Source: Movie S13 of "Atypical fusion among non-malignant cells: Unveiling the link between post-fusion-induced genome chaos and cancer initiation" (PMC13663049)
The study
The authors co-culture two populations of M13SV1 human breast epithelial cells (non-transformed), one expressing H2B-mCherry and one H2B-GFP, and select clones from spontaneous cell fusion that carry both labels ("hybrids"). They follow these clones from early (4–6) to late (20–22) passages and examine their DNA content, division, nuclear shape, gene expression and behaviour.

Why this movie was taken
It belongs to the single-cell fate tracking, in which individual hybrid cells and their descendants are followed by live imaging. The single panel appears to be an Incucyte overlay of phase contrast (grey) with the green and orange fluorescence channels. H2B labels chromatin; yellow is presumably GFP and mCherry together. For this tracking, cells were synchronised by double thymidine block, released 6–8 h before imaging, and imaged with a 20× objective every 15 min for up to 72 h. These settings are not restated for this movie. Clone, passage, scale and exact duration are not given, and no clock is printed.

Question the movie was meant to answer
What happens to a hybrid cell and its descendants over time?

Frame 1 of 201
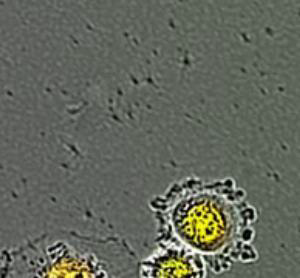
The central cell is a human breast epithelial hybrid that carries chromatin labels from both parental populations. Its overlapping H2B-GFP and H2B-mCherry signals fit a fusion origin: once two cells merge, one cytoplasm makes both histones and loads them into all the chromatin, so double labelling cannot show which parent a chromosome came from. Fusion also joins two genomes and two sets of centrosomes. Such a cell must then copy a large genome and divide it with a spindle that may have extra poles. The movie asks whether this hybrid divides cleanly, missegregates chromosomes, arrests or dies.

For now the cell is compact and thick, with a phase-bright rim, and a skirt of ruffles or blebs surrounds it, so its cortex is probably contractile and its spreading limited. H2B fills a broad, mottled disc rather than a metaphase plate or two separated sets, so chromosome segregation is not evident; the dark gaps could be nucleoli or overlying granules. If the usual thymidine release applies, the cell is probably in late S or G2, though rounding could also mean recent replating, approaching mitosis or stress. Two labelled neighbours lie beside it, one with relatively more mCherry, and open substrate leaves room to spread and migrate.

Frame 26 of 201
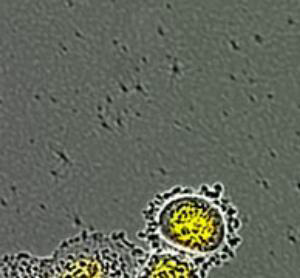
The central hybrid stays in an interphase-like state and does not divide during this interval. Its H2B remains one broad, mottled disc, with no condensed plate or separated sets. If imaging was every 15 min, that is about six hours, so imminent mitosis becomes less likely. A prolonged G2 or a cell-cycle arrest is possible, but chromatin shape alone cannot tell them apart.

The cell body becomes somewhat broader and more oval, which could reflect growth or a shape change. The peripheral blebs or ruffles keep rearranging, indicating an active cortex, yet the cell hardly moves relative to marks on the substrate.

The flat, mCherry-rich neighbour probably divides meanwhile. Within one sample it gathers into a bright-rimmed sphere with fine radial fibres around it, as when a rounding cell leaves retraction fibres on the substrate. About an hour later two lobes replace the sphere, then two mCherry-rich bodies flatten side by side and spread a granular sheet. The shared label bias fits sisters, though the field edge hides much of the sequence and a second cell could have moved in. Its quick respreading on the same surface means that recent replating explains the hybrid's compactness less well.

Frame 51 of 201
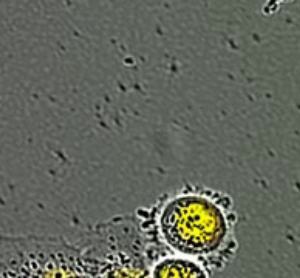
The central hybrid still does not divide: H2B stays a single mottled disc, and the body stays round and fixed relative to substrate marks. At the assumed 15-minute interval, that makes about 12.5 hours without mitosis, which favours a long delay or arrest over imminent division. Its blebs keep turning over, so the cell is probably alive and contractile. Granular cytoplasm becomes clearer on the side facing the flat neighbours, perhaps because the nucleus sits off-centre or vesicles gather there.

Those neighbours extend a thin lamella that reaches the hybrid's edge. Two separate interphase nuclei with dark, nucleolus-like spots come into view in this cytoplasm; this fits the suggested division, but two original cells or one binucleate cell remain possible. The nuclei later slip partly out of view because the field shifts, not because the cells withdraw.

The compact neighbour touching the hybrid becomes rounder and brighter-rimmed late on. It could be nearing mitosis or loosening its adhesions, but its H2B shows no clear plate.

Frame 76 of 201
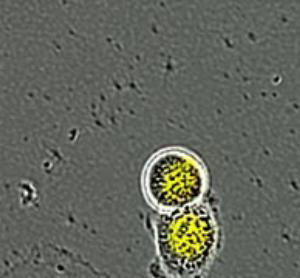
The central hybrid now rounds into a smooth sphere, a change that fits mitotic entry. It keeps its blebs until a fairly abrupt switch; then most disappear, its outline contracts and its phase halo thickens. In mitosis, RhoA-driven cortical tension, osmotic pressure and loosened adhesions make cells taller like this, giving the spindle room. Its H2B becomes more patchy and later lies toward one side, but shows no plate or separated sets. Prophase or prometaphase is therefore only probable; adhesion loss, stress or early death could look similar, and the thick sphere blurs chromatin detail. If this is mitosis, the cell was delayed, about 17 hours at the assumed interval, rather than permanently arrested.

Before rounding, the hybrid was already shifting away from the flat neighbours, and the compact labelled neighbour moved with it. That neighbour loses its bright rim and broadens around one interphase-like nucleus, so its earlier rounding did not lead to a visible division. The flat cells' margin no longer reaches the pair.

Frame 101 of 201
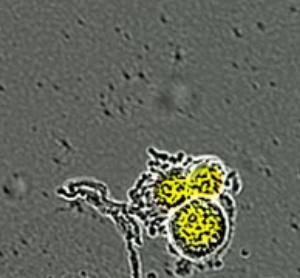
The hybrid divides, so its rounding was mitotic and its roughly 20-hour wait (at the assumed interval) was a delay, not an arrest. The sphere elongates into a lopsided peanut, and one sample later a deep cleft separates two lobes, each with its own H2B mass. The split takes about half an hour, as expected when the anaphase spindle positions a RhoA-driven actomyosin ring between the chromosome sets. The cell had been a bleb-free sphere for almost three hours before cleaving, against about an hour for the flat neighbour's probable division. Slow chromosome alignment could explain this, but no plate is resolved, so an earlier multipolar stage or small missegregation could be missed.

Mitotic tension then relaxes: the bright rim fades, blebs return and the larger lobe flattens. The two nucleus-like H2B masses press together, stand apart with a clear cleft for a time, then meet again. Two overlapping daughters therefore fit better than a binucleate cell, but a midbody or chromatin bridge could still join them; abscission is unproven.

The compact neighbour rounds, flattens and rounds again around a single mottled disc, so fluctuating contraction is more likely than mitosis. A long branched strand touching the pair is probably loose material, because a similar strand drifted free of any cell shortly after the division.

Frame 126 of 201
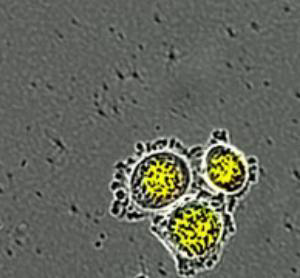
The hybrid's division has yielded two separately outlined daughter cells, which argues against immediate furrow regression into one binucleate cell. The daughters first crowd over each other and the compact neighbour. By about halfway through the interval the smaller one has its own bright rim beside the larger, and by the end a gap with only blebs and ruffles lies between them. No chromatin bridge is visible, although a thin one or a midbody could be missed under the blebs, so abscission is probable rather than proven.

Both daughters carry both H2B labels in single interphase-like nuclei. The smaller nucleus ends about a fifth smaller in area than its sister's, perhaps reflecting unequal cytokinesis or chromosome segregation, but the small cell is rounder and probably thicker, and its profile broadens later. Area therefore cannot establish unequal DNA content. Both still bleb and stay compact, so they are contractile and barely spread.

The compact neighbour loses its rounding within two samples, then rounds and flattens again at least twice around one undivided, clearly larger nucleus. Such repeated reversals fit transient contraction or partial detachment rather than mitosis.

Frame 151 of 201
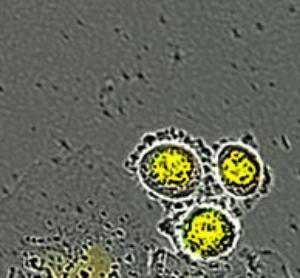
The hybrid's two daughters stay alive, separately outlined and in interphase about 17.5 hours after the cleft formed (at the assumed interval), so the furrow has not regressed so far. A thin bridge under the blebs between them could still escape notice. Each keeps one H2B-labelled nucleus. The smaller daughter's nucleus ends with clearer round gaps, probably nucleoli and another sign of interphase. Persistent blebs show that their cortex is still active, yet both remain compact.

One of the three compact cells, with slightly more H2B-GFP relative to H2B-mCherry than the daughters, rounds, flattens and rounds again over hours without dividing. Such reversals suggest fluctuating adhesion and contractility rather than mitosis; its final rounding shows no plate.

Flat cells, perhaps those seen earlier, migrate toward the trio while substrate marks barely shift. A ruffled margin leads, thins into a broad lamella, and granular cytoplasm and dim nuclei follow, as expected if actin protrusion advances the front before the cell body. Their nuclei carry both labels and are probably dimmer partly because they are spread thin. Since the same substrate supports this spreading, the daughters' compactness is probably intrinsic to their state.

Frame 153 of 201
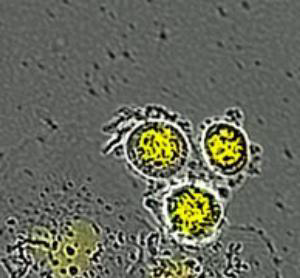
Both daughters keep single, interphase-like nuclei and hold their place on the substrate over these two samples (about 30 minutes at the assumed interval). At the larger daughter's free margin, a thin, folded veil suddenly reaches roughly a cell diameter over the open substrate; by the next sample only short, finger-like folds lie against the blebbing edge. Loose material brushing against or settling on the cell is at least as likely as a failed protrusion, because strands with the same folded texture have drifted past free of any cell. If the veil is the daughter's own membrane, actin pushed it out without firm adhesion, so it lifted, folded back and did not pull the cell along. Samples this far apart cannot tell the two apart.

The third compact cell stays rounded without a plate or separated H2B sets, so mitosis is still unproven. The flat cells barely advance; another dim nucleus beneath the trio comes into view mainly because the field shifts.

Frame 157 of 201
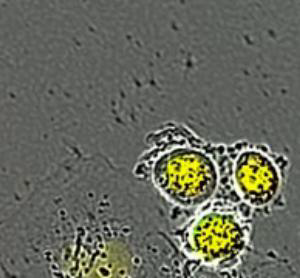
The larger daughter carries a layered crest along its free margin but gains no ground. The finger-like folds left from the veil merge into this crest, which changes shape at each sample and ends draped over the side facing away from the third cell. Continued actin-driven ruffling without adhesion would produce this; so would caught material pushed about by the blebbing edge beneath it, and nothing here reports which. Both daughters hold their place on the substrate, and bleb-like protrusions now fill more of the space between them; each cell keeps its own rim and a single interphase-like nucleus.

The third cell stays rounded for roughly another hour at the assumed interval, with no plate or separated H2B sets, so contraction or weak adhesion still explains it better than normal mitosis. Its H2B-GFP fringe has two likely sources. The GFP signal sits slightly to the same side of mCherry in the labelled nuclei generally, so channel misalignment contributes; but this cell's overall GFP share is also several per cent above the daughters', which a shift alone would not give.

One flat cell's nucleus edges slightly toward the trio, consistent with slow migration.

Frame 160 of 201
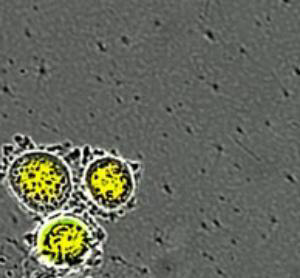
The larger daughter's free margin clears without the cell gaining ground. Over about 45 minutes at the assumed interval, the layered crest breaks into finger-like folds, then mostly disappears, leaving a cluster of knobs on one side. Membrane folds collapsing before they anchor, or loose material coming away, would both look like this. Both daughters hold their place relative to substrate marks; the apparent jump at the end is a field shift, which also takes the flat cells' nuclei out of view. The smaller daughter changes from oval to nearly round, probably a small change in tension or adhesion, and both keep single, interphase-like nuclei.

The third cell stays rounded and bright-rimmed. Its H2B looks more streaked at the end, but shows no plate or separated sets, and overlying granules could cause the pattern. Its H2B-GFP fringe persists on one side while the daughters show little, so a uniform channel offset explains it less well; height-dependent blur or movement between exposures remains possible.

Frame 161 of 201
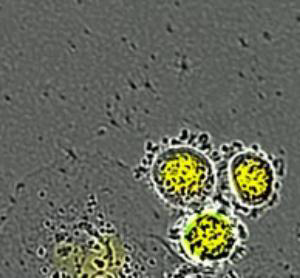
The hybrid's two daughters and the third compact cell stay anchored over this single interval, about 15 minutes if the assumed rate holds. They move with the substrate marks, so their large displacement is a field shift, not migration.

Their cortex is still active. The larger daughter's cluster of knobs gives way to small, bleb-like protrusions spread along its free margin, and the smaller daughter goes from nearly round back to oval. This quick reversal suggests its earlier rounding was a passing change in tension or adhesion, not mitotic entry. Both keep single, interphase-like nuclei.

The third cell's streaked H2B becomes coarsely mottled again, with no plate or separated sets, so overlying granules probably contributed to the streaks. Its H2B-GFP fringe is weaker but remains.

The field shift brings the flat cells back into view: dim, double-labelled nuclei sit among vesicle-like granules behind a broad, thin lamella. They remain well spread, but whether they advanced cannot be judged.

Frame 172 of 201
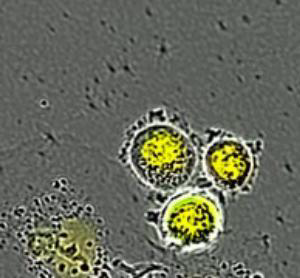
The larger daughter becomes more polarised inside without migrating. Its H2B-labelled nucleus now sits toward the free margin, and granular cytoplasm gradually collects on the side facing the third cell. This lasts most of the interval (nearly three hours at the assumed rate), unlike the passing surface folds, and recalls the hybrid's own layout before division. Probably the nucleus has shifted off-centre, or vesicles have gathered beside it.

The smaller daughter briefly loses its crisp rim as short projections surround it, then rounds again, so its tension or adhesion still fluctuates. Both daughters remain separate, with interphase-like nuclei.

The third cell raises a membrane fold toward the daughters that soon draws back. It has stayed rounded for about five hours without a plate or separated H2B sets; a stalled mitosis cannot be excluded. Because an H2B-mCherry fringe appears opposite the H2B-GFP side, in the smaller daughter, I now give channel misalignment more weight.

The flat cells' nuclei no longer approach the trio.

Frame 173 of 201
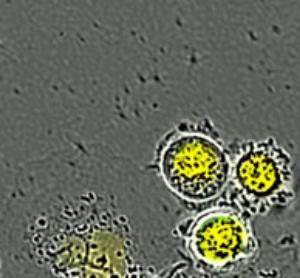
The smaller daughter's surface becomes unsettled again over this single interval, about 15 minutes if the assumed rate holds. Its smooth, bright rim gives way to a dense skirt of knobs and bleb-like projections, mostly on its outer side and toward the third cell. The same switch came and went earlier, so this probably reflects fluctuating cortical tension or adhesion rather than spreading or death. Its H2B remains one rounded nucleus with nucleolus-like gaps.

The larger daughter stays rounded, with its nucleus still off-centre and granules opposite, so its internal polarity persists. Both daughters hold their place on the substrate; their apparent jump is a field shift.

The third cell may have edged away from them, but shows no plate or separated H2B sets. The larger daughter now has a faint H2B-GFP fringe on a similar side, further favouring channel misalignment.

Among the flat cells, a dark seam more clearly separates two dim H2B regions, which could be adjacent nuclei or lobes of one nucleus.

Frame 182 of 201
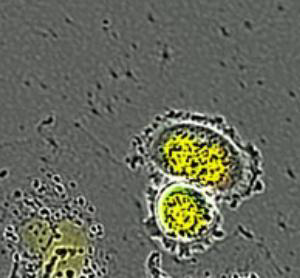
The hybrid's two daughters come back together and probably merge into one binucleate cell, about 23 hours after the cleft formed between them at the assumed interval. The joining is fast: within two samples (about 30 minutes) the gap of blebs between them is gone, both nuclei shift inward, and one oval rim encloses them. A dark seam between the nuclei then fades over about an hour and a half, leaving a nearly continuous H2B mass. Its area stays close to the sum of the two separate nuclei, so they mostly lie side by side rather than stacked, and nuclear fusion is not shown. Membrane fusion could do this, as could furrow regression if a midbody or chromatin bridge still linked the sisters, although a bridge would have had to last nearly a day. Tight overlap or engulfment remains possible, because shared labels cannot show cytoplasmic mixing. If the merger is real, the division's two genomes are back in one cell.

The third cell draws up against the pair but keeps its own rim and shows no mitotic plate.

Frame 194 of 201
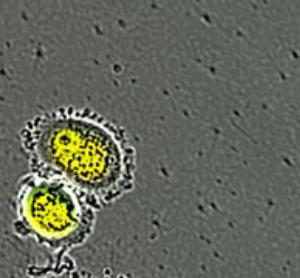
The two reunited daughters remain a single body for about another three hours at the assumed interval, which strengthens the case for a binucleate cell over brief overlap. One smooth oval rim encloses both nuclei throughout, and no gap reopens. The H2B mass still narrows in the middle, most plainly early on, so two nuclei pressed together or overlapping fit better than one fused nucleus. Its area falls by about an eighth, as if the nuclei slide partly over each other or compact slightly. One lobe gains a clear, ring-like hole that persists; it is probably a nucleolus or an overlying vacuole. No plate or separated sets appear. Surface blebs keep turning over, and a thin projection toward the open substrate comes and goes, so the cell is active but hardly migrates.

The third cell stays pressed against this body behind its own bright rim. Its H2B pulls toward the far side, leaving a dark, granular crescent with faint H2B-GFP next to the contact, probably because its nucleus is displaced. Its H2B area does not shrink, so neither mitotic condensation nor dying pyknosis is evident.

The flat cells show clearer nucleolus-like spots, then leave view through a field shift.

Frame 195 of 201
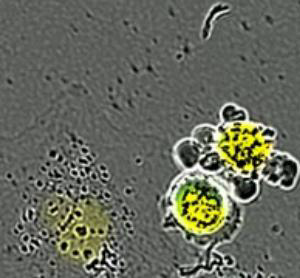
The reunited hybrid body suddenly collapses and probably starts to die by apoptosis. Within one sample (about 15 minutes at the assumed interval), its smooth oval rim is gone, the body contracts tightly around its chromatin, and large balloon-like blebs bulge out all round, far bigger than the small ones it carried before. In apoptosis, caspase-cleaved ROCK1 drives actomyosin contraction that forces cytoplasm through weak spots in the cortex, which fits this speed and form. The blebs carry no obvious H2B, so the nucleus has not visibly broken up. Violent mitotic blebbing or another form of lethal stress remains possible until the cell either recovers or fragments.

The two-lobed H2B mass becomes one round, coarsely mottled disc. Both nuclei collapsing together supports a single shared cell, though engulfment is not excluded.

The third cell, still touching it, keeps its intact rim and displaced H2B, so the collapse is not shared. The flat cells return only through a field shift.

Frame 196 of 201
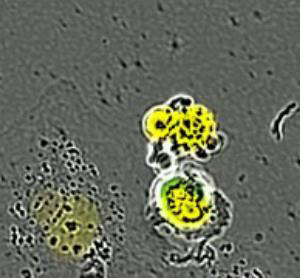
The reunited body continues toward probable apoptotic death, and its chromatin is no longer one mass. Within a single sample (about 15 minutes at the assumed interval), a smaller H2B-filled lobe with a smooth rim and a dark central gap bulges from the larger mottled mass. Chromatin forced into a bleb, as in apoptotic nuclear break-up, could produce this. The lobe could equally be one of the two nuclei pushed apart again, or a sister escaping incomplete engulfment. Highly unequal division cannot be ruled out, but no plate preceded it.

Most of the balloon-like blebs have shrunk or withdrawn, leaving a few small ones, so the cortex can still contract. The body also shifts nearly its own nuclear width relative to substrate marks, probably because adhesions have failed and it has rolled.

The third cell keeps its rim and its place, though a membrane fold now rises toward the dying body. Contact does not show that it is engulfing it.

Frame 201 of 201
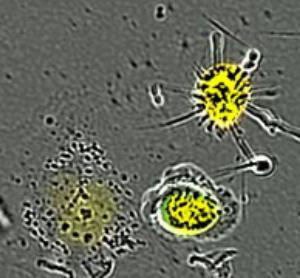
The reunited body now disassembles in the way apoptotic cells do, so I call its death very likely. Over about 75 minutes at the assumed interval, its balloon-like blebs give way to short radial spikes, which quickly lengthen beyond a cell diameter. Late on, some end in rounded beads, and a separate bead-like fragment lies nearby. In apoptotic T cells and monocytes, thin protrusions help split off apoptotic bodies, and the monocytes' beaded ones exclude nuclear DNA and H2B (PMC4490561). The two epithelial lines tested there formed no beaded type, so the match is only one of form. Because the spikes reach past the cell's earlier footprint, they are unlikely to be only retraction fibres.

The H2B lobe changes position and ends within one mottled mass, weakening unequal division or an escaping sister. H2B nearly fills the rounded body but is not evident in the beads. Its area stays no smaller than before the collapse, so neither pyknosis nor nuclear fragmentation is shown. The body shifts away from the third cell, probably through lost adhesion.

That cell keeps its rim and raises ruffles, apparently alive, and the flat cells stay spread. Here, then, the hybrid divided after a delay, its daughters probably merged, and the product died.

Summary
Fusion hybrids keep two parental genomes in one cell, which the cell must copy, segregate and partition. Times assume 15 minutes per frame. The double-labelled hybrid stayed compact and blebbing in an interphase-like state for about 17 hours. It then rounded for mitosis, stayed a smooth sphere for almost three hours, and at about 20 hours split within half an hour into two H2B-labelled lobes. These became two separate daughters, clearly apart by about 31 hours, each with one interphase-like nucleus. They blebbed but barely migrated. At about 43–43.5 hours they appeared to rejoin within 30 minutes, and one rim enclosed both nuclei for about five hours. Between frames 194 and 195 (about 48.5 hours), this body contracted and bulged into large blebs. By about 50 hours it was a rounded remnant with long beaded protrusions, very likely apoptotic. A compact neighbour rounded repeatedly without visible division and survived, as did the flat, spread cells, although these were not always in view. A flat neighbour probably divided early on, rounding for only about an hour.

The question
Largely answered for this one lineage. The hybrid divided after a delay, gave two daughters, which probably merged, and the product very likely died. Division is clear at frames 80–82, and separate daughters at 126–173. The merger (173–175, persisting to 194) is probable: overlap or engulfment could look similar. The same footage also appears among the paper's files as Movie S4, captioned as two hybrid daughter cells fusing together during mitosis. The authors therefore seem to read a fusion too, although the joining seen here came about 23 hours after cleavage, between interphase-like cells. All compact cells carry both labels and crowded together around frames 101–113, but the neighbour's nucleus stayed distinctly larger and on its own side, so an identity swap is unlikely. Collapse and disassembly are clear at 195–201, but no caspase signal proves apoptosis. No metaphase plate was resolved, so segregation accuracy is unknown. One lineage cannot show how common this fate is.

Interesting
1. Sisters rejoined about 23 hours after cleaving. This could be true re-fusion or late furrow regression along a midbody or chromatin bridge that persisted for most of a day. I am moderately confident of a merger, but not of its mechanism. Photoconvert cytoplasm in one daughter, and image membrane, midbody and DNA by confocal.

2. The body collapsed about 5 hours after merging, while its touching neighbour survived. Extra centrosomes can activate the PIDDosome and caspase-2. This leads to p53-dependent arrest after failed cytokinesis (PMC5287111), and to apoptosis in blood cells, whereas epithelial cells frequently arrest (PMC11524169). Death from merging is therefore not the expected epithelial outcome, and timing may be coincidental; the long mitosis or earlier damage could matter instead. My confidence in a causal link is low. Compare death rates in merged and unmerged daughters using a caspase-3 reporter, with p53 or caspase-2 depletion and controls for light and thymidine.

3. Compact, blebbing cells and flat, granular cells carrying both labels shared one substrate. The difference is clear; its cause is unknown, perhaps contractility, ploidy or senescence. Test ROCK inhibition, adhesion staining, DNA content, EdU and senescence-associated β-galactosidase.

